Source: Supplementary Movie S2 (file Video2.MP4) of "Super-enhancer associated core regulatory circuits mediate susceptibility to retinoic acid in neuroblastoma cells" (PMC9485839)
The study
The authors treat three human neuroblastoma cell lines with all-trans-retinoic acid (ATRA), a drug used in maintenance therapy to push tumour cells to differentiate, then remove it. They compare cell shape, gene expression and the active-enhancer mark H3K27ac in control, treated and withdrawn cells.

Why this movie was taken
It follows living SH-SY5Y cells (adrenergic type, MYCN not amplified) after ATRA is withdrawn. Before this, cells had 10 µM ATRA for 14 days with serum lowered to 1%, including a later stage in ATRA-containing neurobasal medium with ECM, B27, BDNF and cAMP. For withdrawal, cells go into ATRA-free DMEM/F12 with 10% serum; the study's withdrawal period is 96 h. Single greyscale transmitted-light panel, with no fluorescent marker. Printed scale bar 300 µm; printed field 1.70 x 1.27 mm. About 11 frames; no clock is printed and the frame interval is not stated.

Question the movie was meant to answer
What happens to the shape and growth of the cells over time once ATRA is removed?

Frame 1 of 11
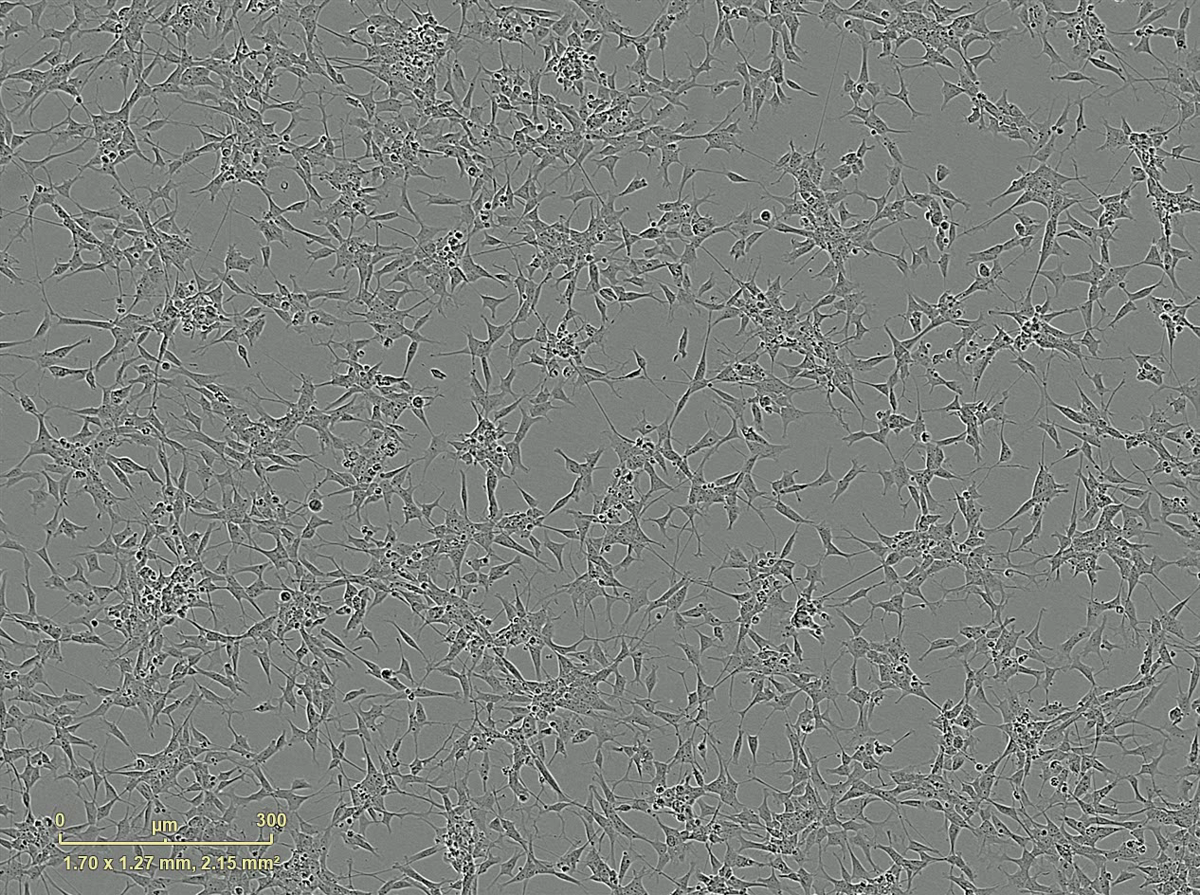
SH-SY5Y cells are sympathoadrenal-lineage tumour cells stalled short of becoming neurons. In other work, ATRA binds RAR/RXR receptors on chromatin, switches on neuronal genes and slows the cell cycle, while BDNF acting through TrkB, together with cAMP signalling, supports survival and neurite growth. Those neurites are held out by microtubule bundles and by adhesion at their tips. The experiment takes away the ligand and the neurotrophic supplements and restores 10% serum, asking whether the differentiated state sustains itself or needs continuous signalling. Because serum itself drives growth and can make neurites retract through LPA and RhoA, any reversal cannot be credited to ATRA loss alone.

At the start, the population still looks partly neuron-like. Many cells have tapered or triangular bodies with fine processes, and a few long, straight neurites cross open ground to link neighbouring groups. Other cells are broader, flatter and short-branched, so differentiation is probably uneven, as is usual for this line. Cells gather into loose clusters joined by strands, leaving much bare substrate for growth. Small, rounded, refractile bodies crowd the clusters; these are probably dying cells and fragments left by the long low-serum treatment, although some of the larger round cells could be in mitosis.

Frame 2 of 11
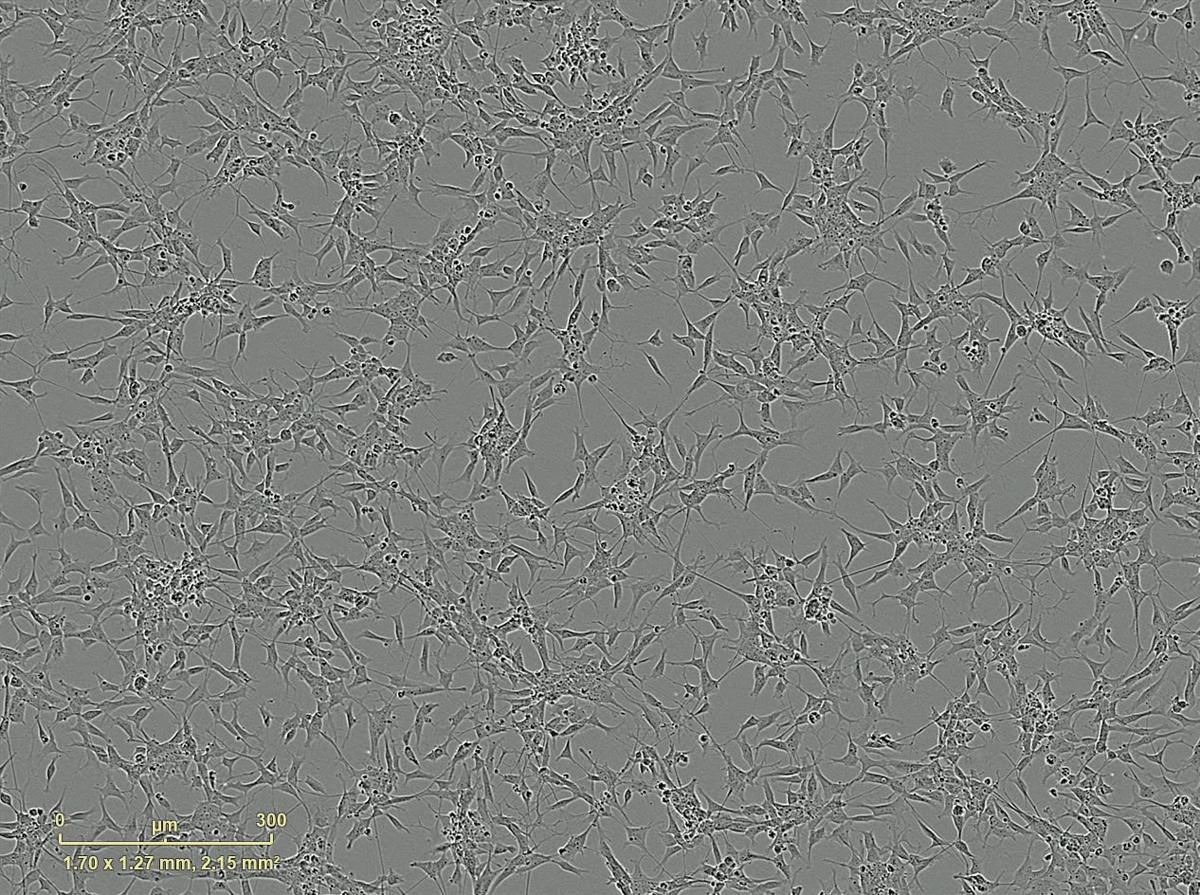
The cells are moving and re-forming contacts, but they have not lost their neuron-like shape. Between and around clusters, individual tapered cells have changed position and orientation so much that most cannot be matched one to one. The main clusters stay where they were, probably because cell-cell adhesion and shared neurites anchor them while looser cells crawl on the substrate. Fine processes still fan out from cluster edges, and some long neurites still span gaps. Nothing in the frames marks when the medium was changed. If serum has already been restored, it has not caused wholesale neurite collapse, which would be expected to be fast if RhoA-driven contraction dominated; in sensory neurons, for example, the serum lipid S1P makes growth cones retract within about 15 minutes [PMC5641356]. If it has not, this is still the differentiated culture, kept in shape by its supplements.

Growth is not yet evident: cell cover is almost unchanged and the large gaps remain open. Several large round cells have gone from their earlier places and others have appeared elsewhere, which fits passing mitoses but also detachment of dying cells. Refractile bodies persist within the clusters, so debris is not being cleared quickly.

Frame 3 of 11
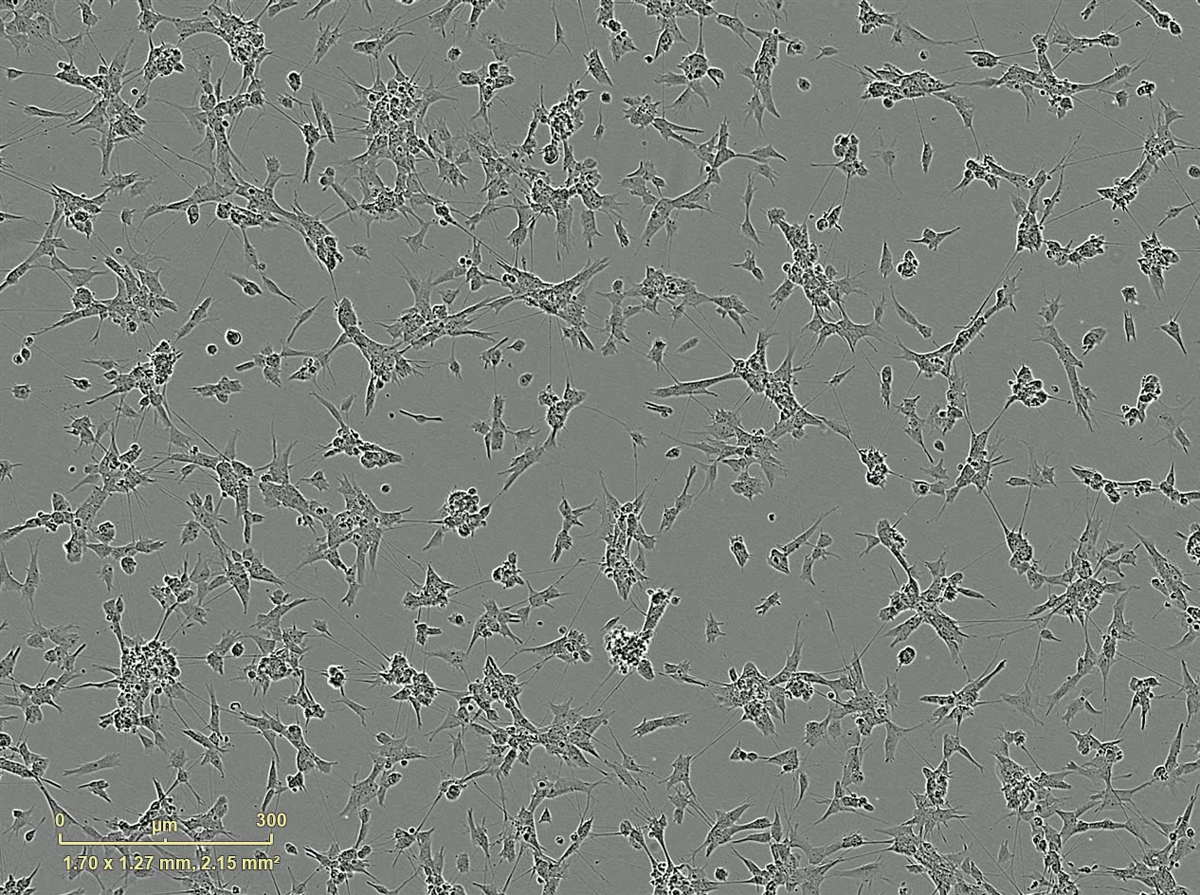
The cells have pulled in and lost much of their hold on the substrate, and the sheet has opened up sharply: clear ground between cells rises from about 16% to 38% of the area. Spread, tapered bodies that filled the spaces between clusters are now mostly small, compact, spiky-edged cells or tight clumps. Far fewer isolated cells lie between the clumps; some have probably been drawn into clumps, where they cannot be counted, and others may have detached. Several large clusters keep their relative arrangement despite a shift of the whole field by about 100 µm, suggesting the plate was handled, perhaps for a medium change.

Serum LPA driving RhoA and myosin contraction would fit this shape change, and the switch to withdrawal medium may have come only now. Fluid shear or ATRA and neurotrophin loss could also contribute, and nothing in the frames separates these causes. The neurites have not all collapsed: thin, straight strands still join clumps, probably under tension as the bodies contract. Growth is not visible.

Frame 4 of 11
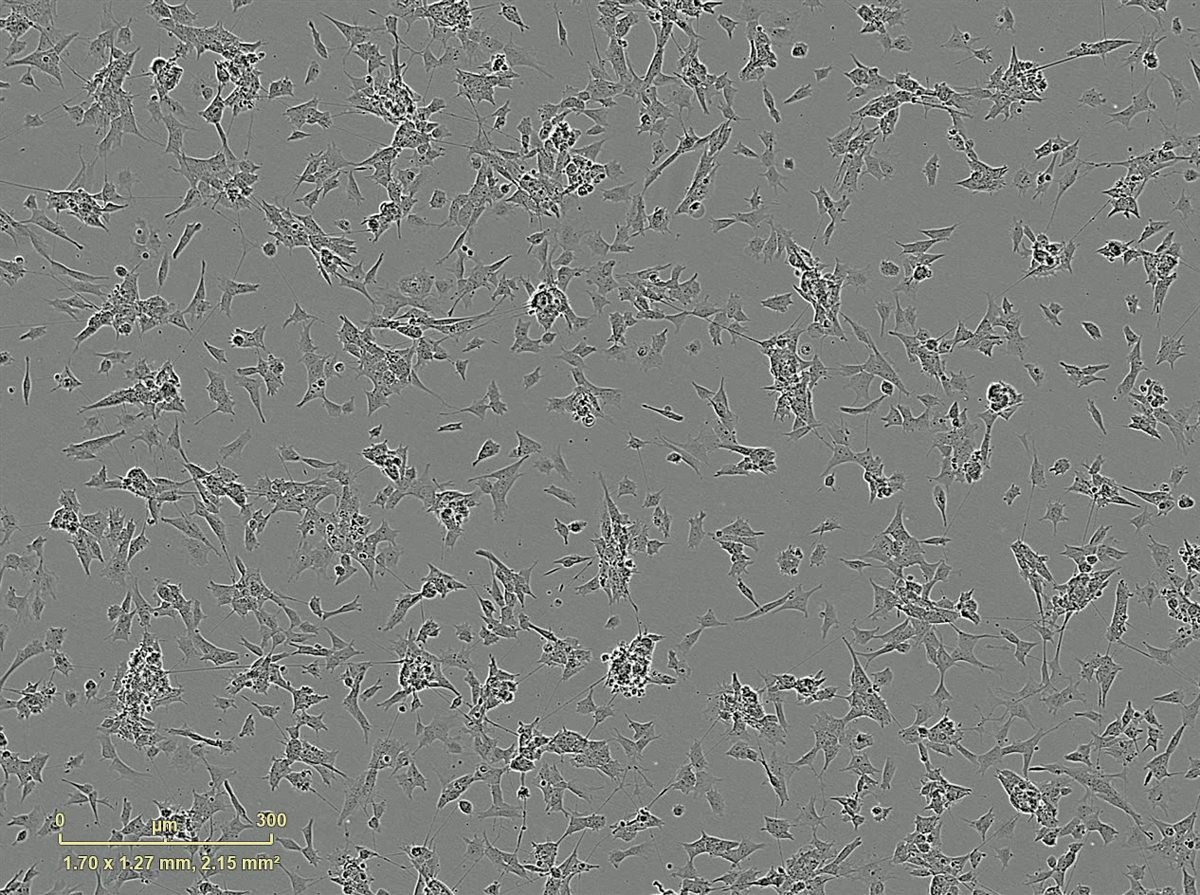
The cells are re-spreading and leaving their clumps, and they are losing the neurite network as they do so. Compact, spiky bodies have given way to flatter, fainter, polygonal or short-tapered cells, many of them now single on ground that was bare. Recovery has only begun: clear ground falls merely from about 38% to 36%, still more than twice its share before the contraction, and many clumps stay tight. Most of the thin, straight strands that radiated from clumps and bridged gaps are gone, though a few persist. The contraction was therefore at least partly reversible, while the long processes have not recovered with it.

Serum fibronectin and vitronectin probably support new integrin adhesions and Rac-driven spreading, while neurites without ATRA, BDNF and cAMP support retract or break as cells move apart. Shape alone cannot show that neuronal genes have been switched off.

The extra single cells could come from dispersal as much as division, so growth remains unproven. The densest refractile clusters stay put, probably holding dead cells and debris.

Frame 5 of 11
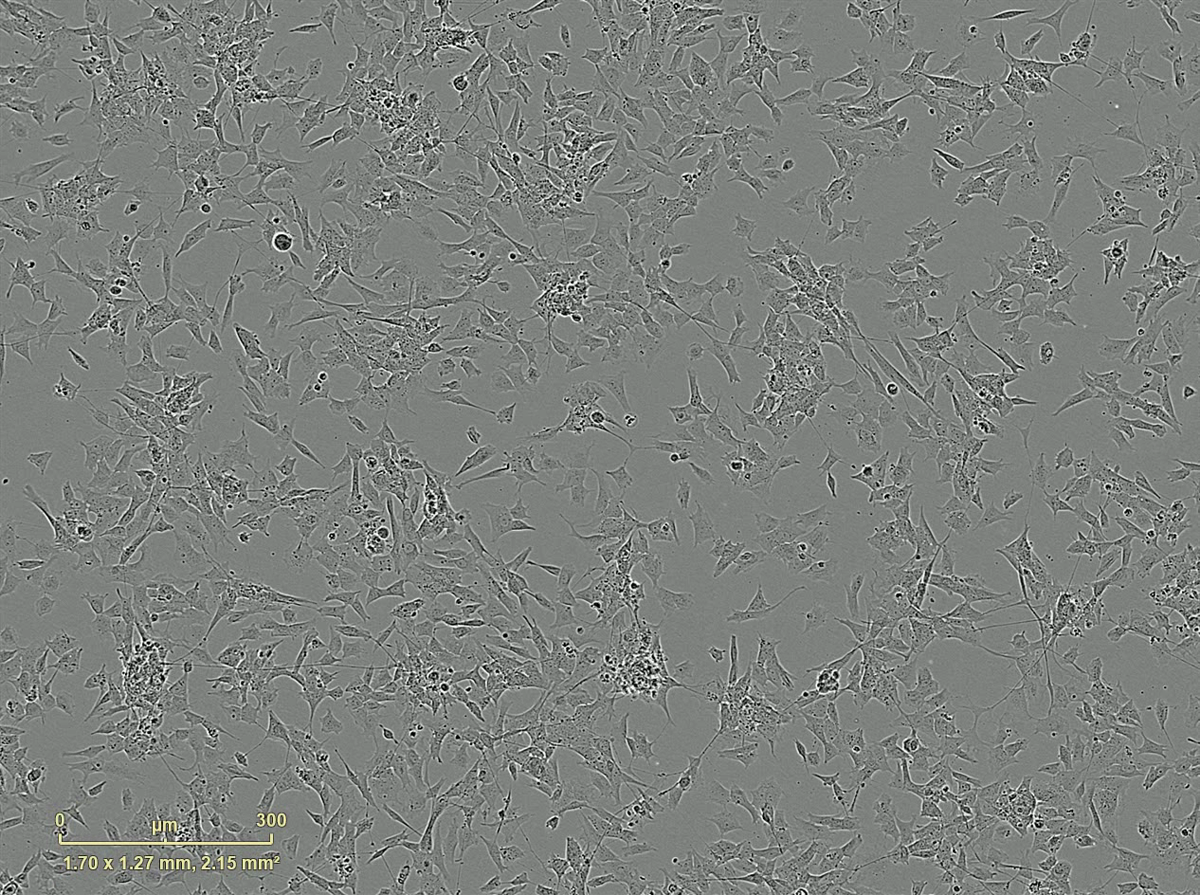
The cells are leaving their clumps and flattening, so they cover much more of the substrate; whether the population is also growing is not yet clear. Flat, polygonal and spindle-shaped cells fill many former gaps, especially where cover was already denser, while sparser regions stay open. Clear ground drops from about 36% to 23%, yet remains above the 16% seen before the contraction, so this gain is still recovery of lost cover. Some compact clumps have loosened into low, spread groups, and cells that were packed together can now be seen singly. That dispersal could account for most of the apparent rise in number; division may contribute, though no mitosis can be followed here.

Serum mitogens acting through ERK and PI3K–AKT could raise cyclin D, while loss of ATRA could relax cell-cycle inhibitors such as p27. The frames cannot separate these causes.

Most cells have short, tapering processes, but a thin, taut strand still joins two lower clusters although one has largely flattened. Some established neurites therefore outlast body spreading, so the neuron-like shape is being diluted and remodelled, not uniformly erased. The densest refractile clusters persist, probably as packed cells with trapped debris.

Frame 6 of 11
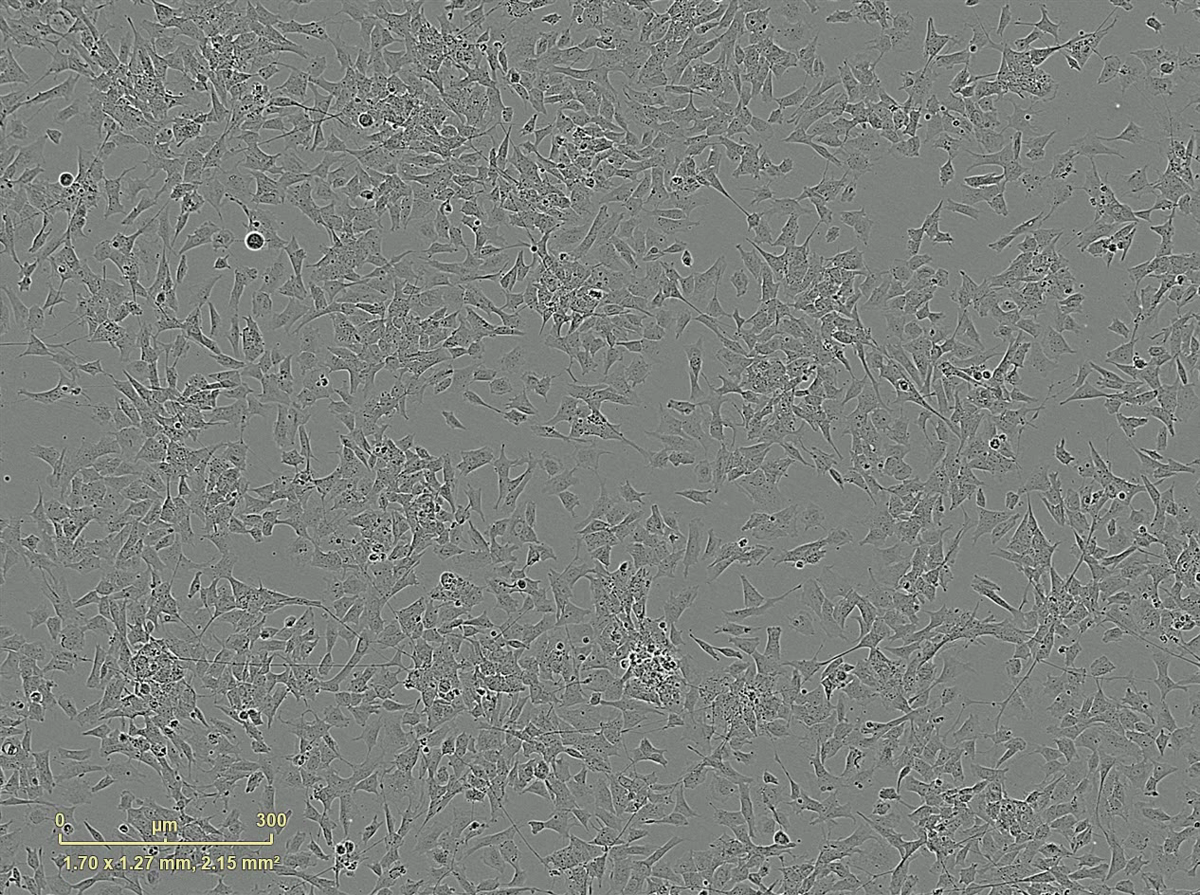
The cells have regained the ground they lost and are joining into a looser, flatter layer. Polygonal and short-tapered cells are more numerous within the clusters and in the strips between them, so many separate groups have merged. The central clearing also holds more cells but is still open. Clear ground is down to about 14%, close to its share before the contraction, and a rough count of visible cells has likewise only returned to about its starting level. Division may well be adding cells in both dense and sparse areas, but unpacking of clumps can still explain much of the rise, so net growth beyond the starting population is not shown. Serum mitogens and relief from ATRA-driven cell-cycle braking remain inseparable candidate causes.

What clearly differs from the start is how the ground is covered: broad, flat bodies now do it, where slender cells and processes did before. Several raised clumps have lowered and spread, probably as cells trade cell-cell cohesion for substrate adhesion. The densest refractile cluster below the clearing stays in place.

Long, thin processes still run beside and across flat cells, and one cell near that cluster keeps a long process in almost the same place. Some may be stable microtubule-supported neurites, others newly extended; fine processes are hard to see among spread cells.

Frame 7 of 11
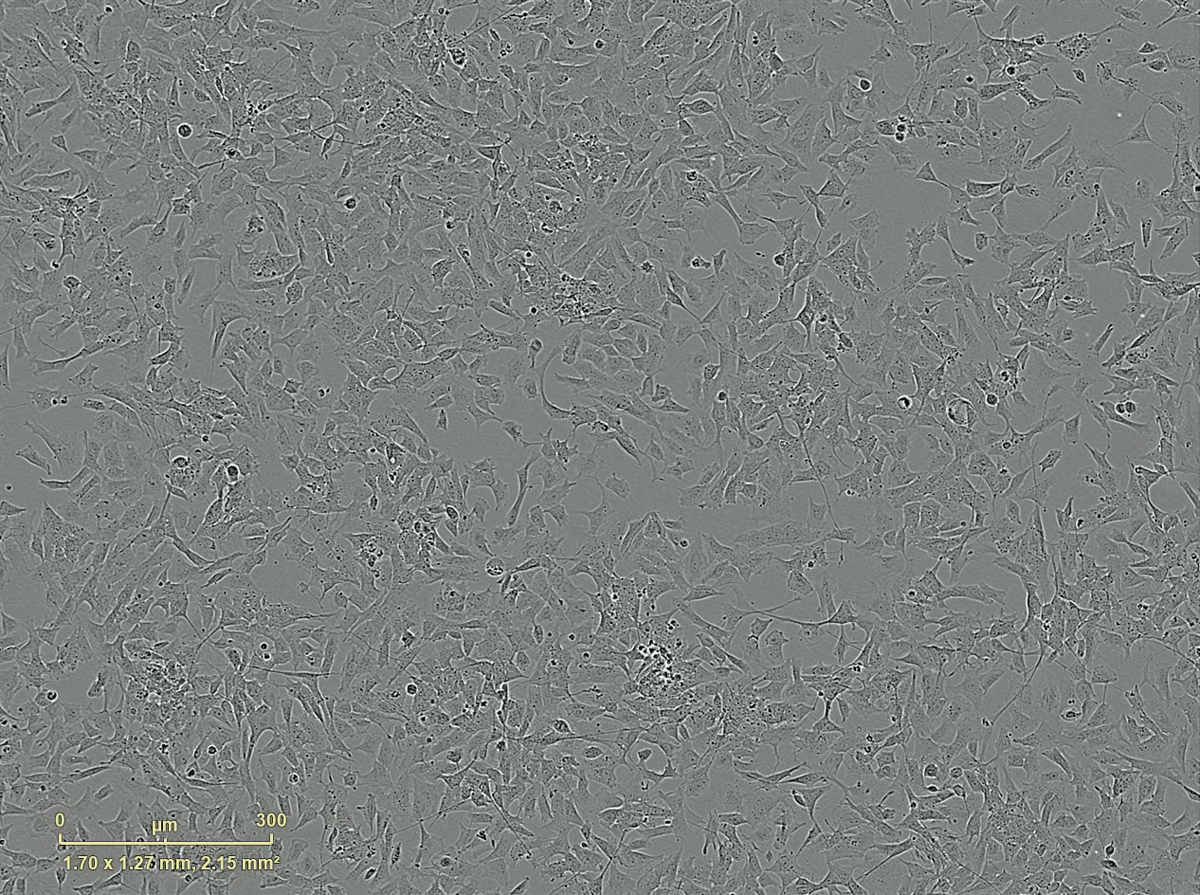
The population is still filling in by growth and spreading, with no sign yet that crowding is holding it back. Flat polygonal cells now occupy much of the strip above the central clearing, and the clearing is narrower, though the sparse upper-right region stays partly open. Cells advance into space from its margins while dense neighbourhoods also stay full, so migration alone would have to thin its source; continued division is the better reading. Scattered round, refractile cells have changed places, which fits passing mitoses, but some could be dying.

At the clearing's edge, one cell stretches into a long, smoothly concave arc. Such curves usually form where contractile actin pulls between separated adhesions, so this long shape need not be a neurite.

The cluster above the clearing is still compact, and the refractile one below it persists. A fine straight process in the lower right also remains, so some neurite-like extensions outlast the regrowth.

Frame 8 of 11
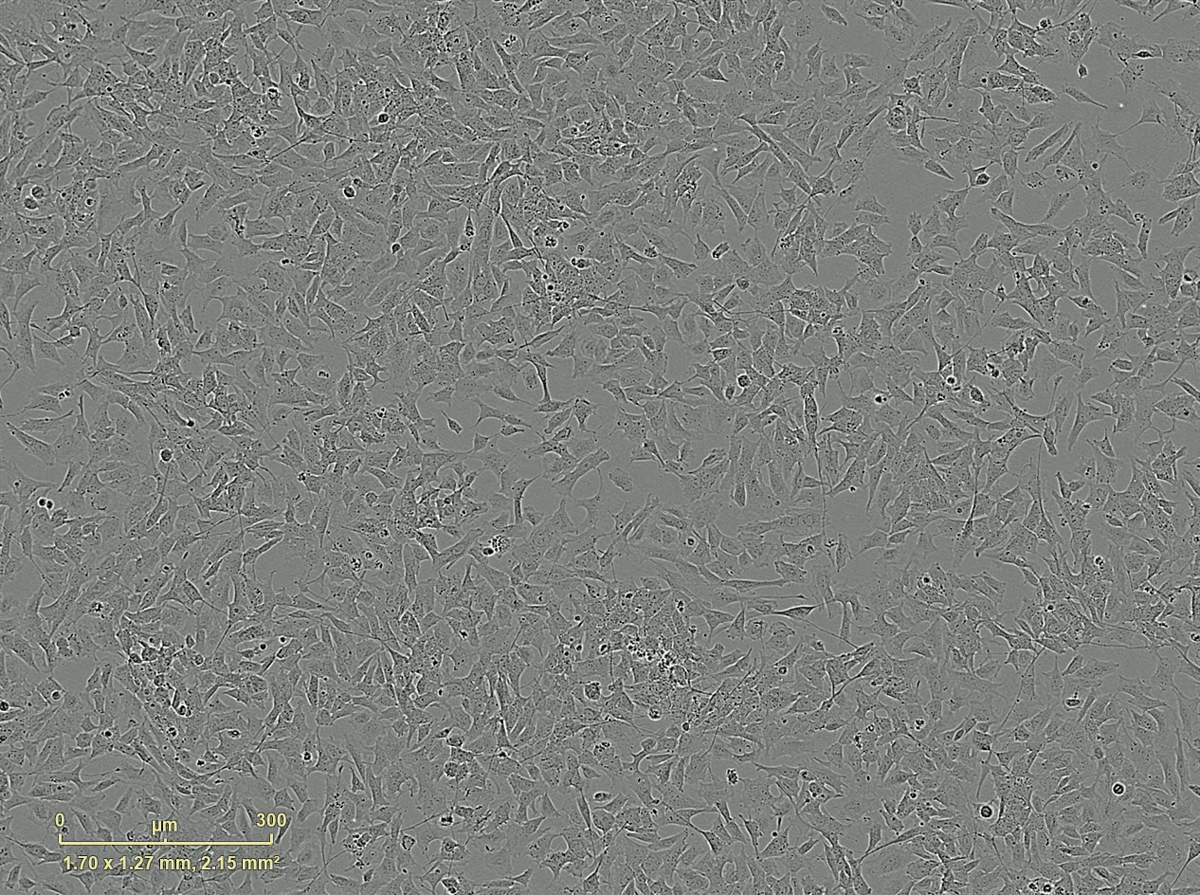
The population is still expanding, and the central clearing is breaking into smaller pockets as cells enter it from both sides. Flat cells fill more of its upper margin while the surrounding dense areas stay full, so division probably still supplies the advance. The sparse upper-right region stays partly open, so the cells have not run out of room.

Along the clearing's lower edge, several cells have become long spindles lying roughly parallel. They may be aligning by contact with neighbours as they migrate; elongation alone does not show renewed neuronal differentiation. The large arc-shaped cell has lost its curve, which favours a temporary, tension-bearing shape over a stable neurite. By contrast, a fine process descending into the clearing remains close to its earlier course, now below a slender cell body.

The refractile cluster holds about as many bright bodies as before, but they shine less strongly and spread cells surround it. Its raised cells are therefore probably settling lower, while the trapped debris has not yet been cleared.

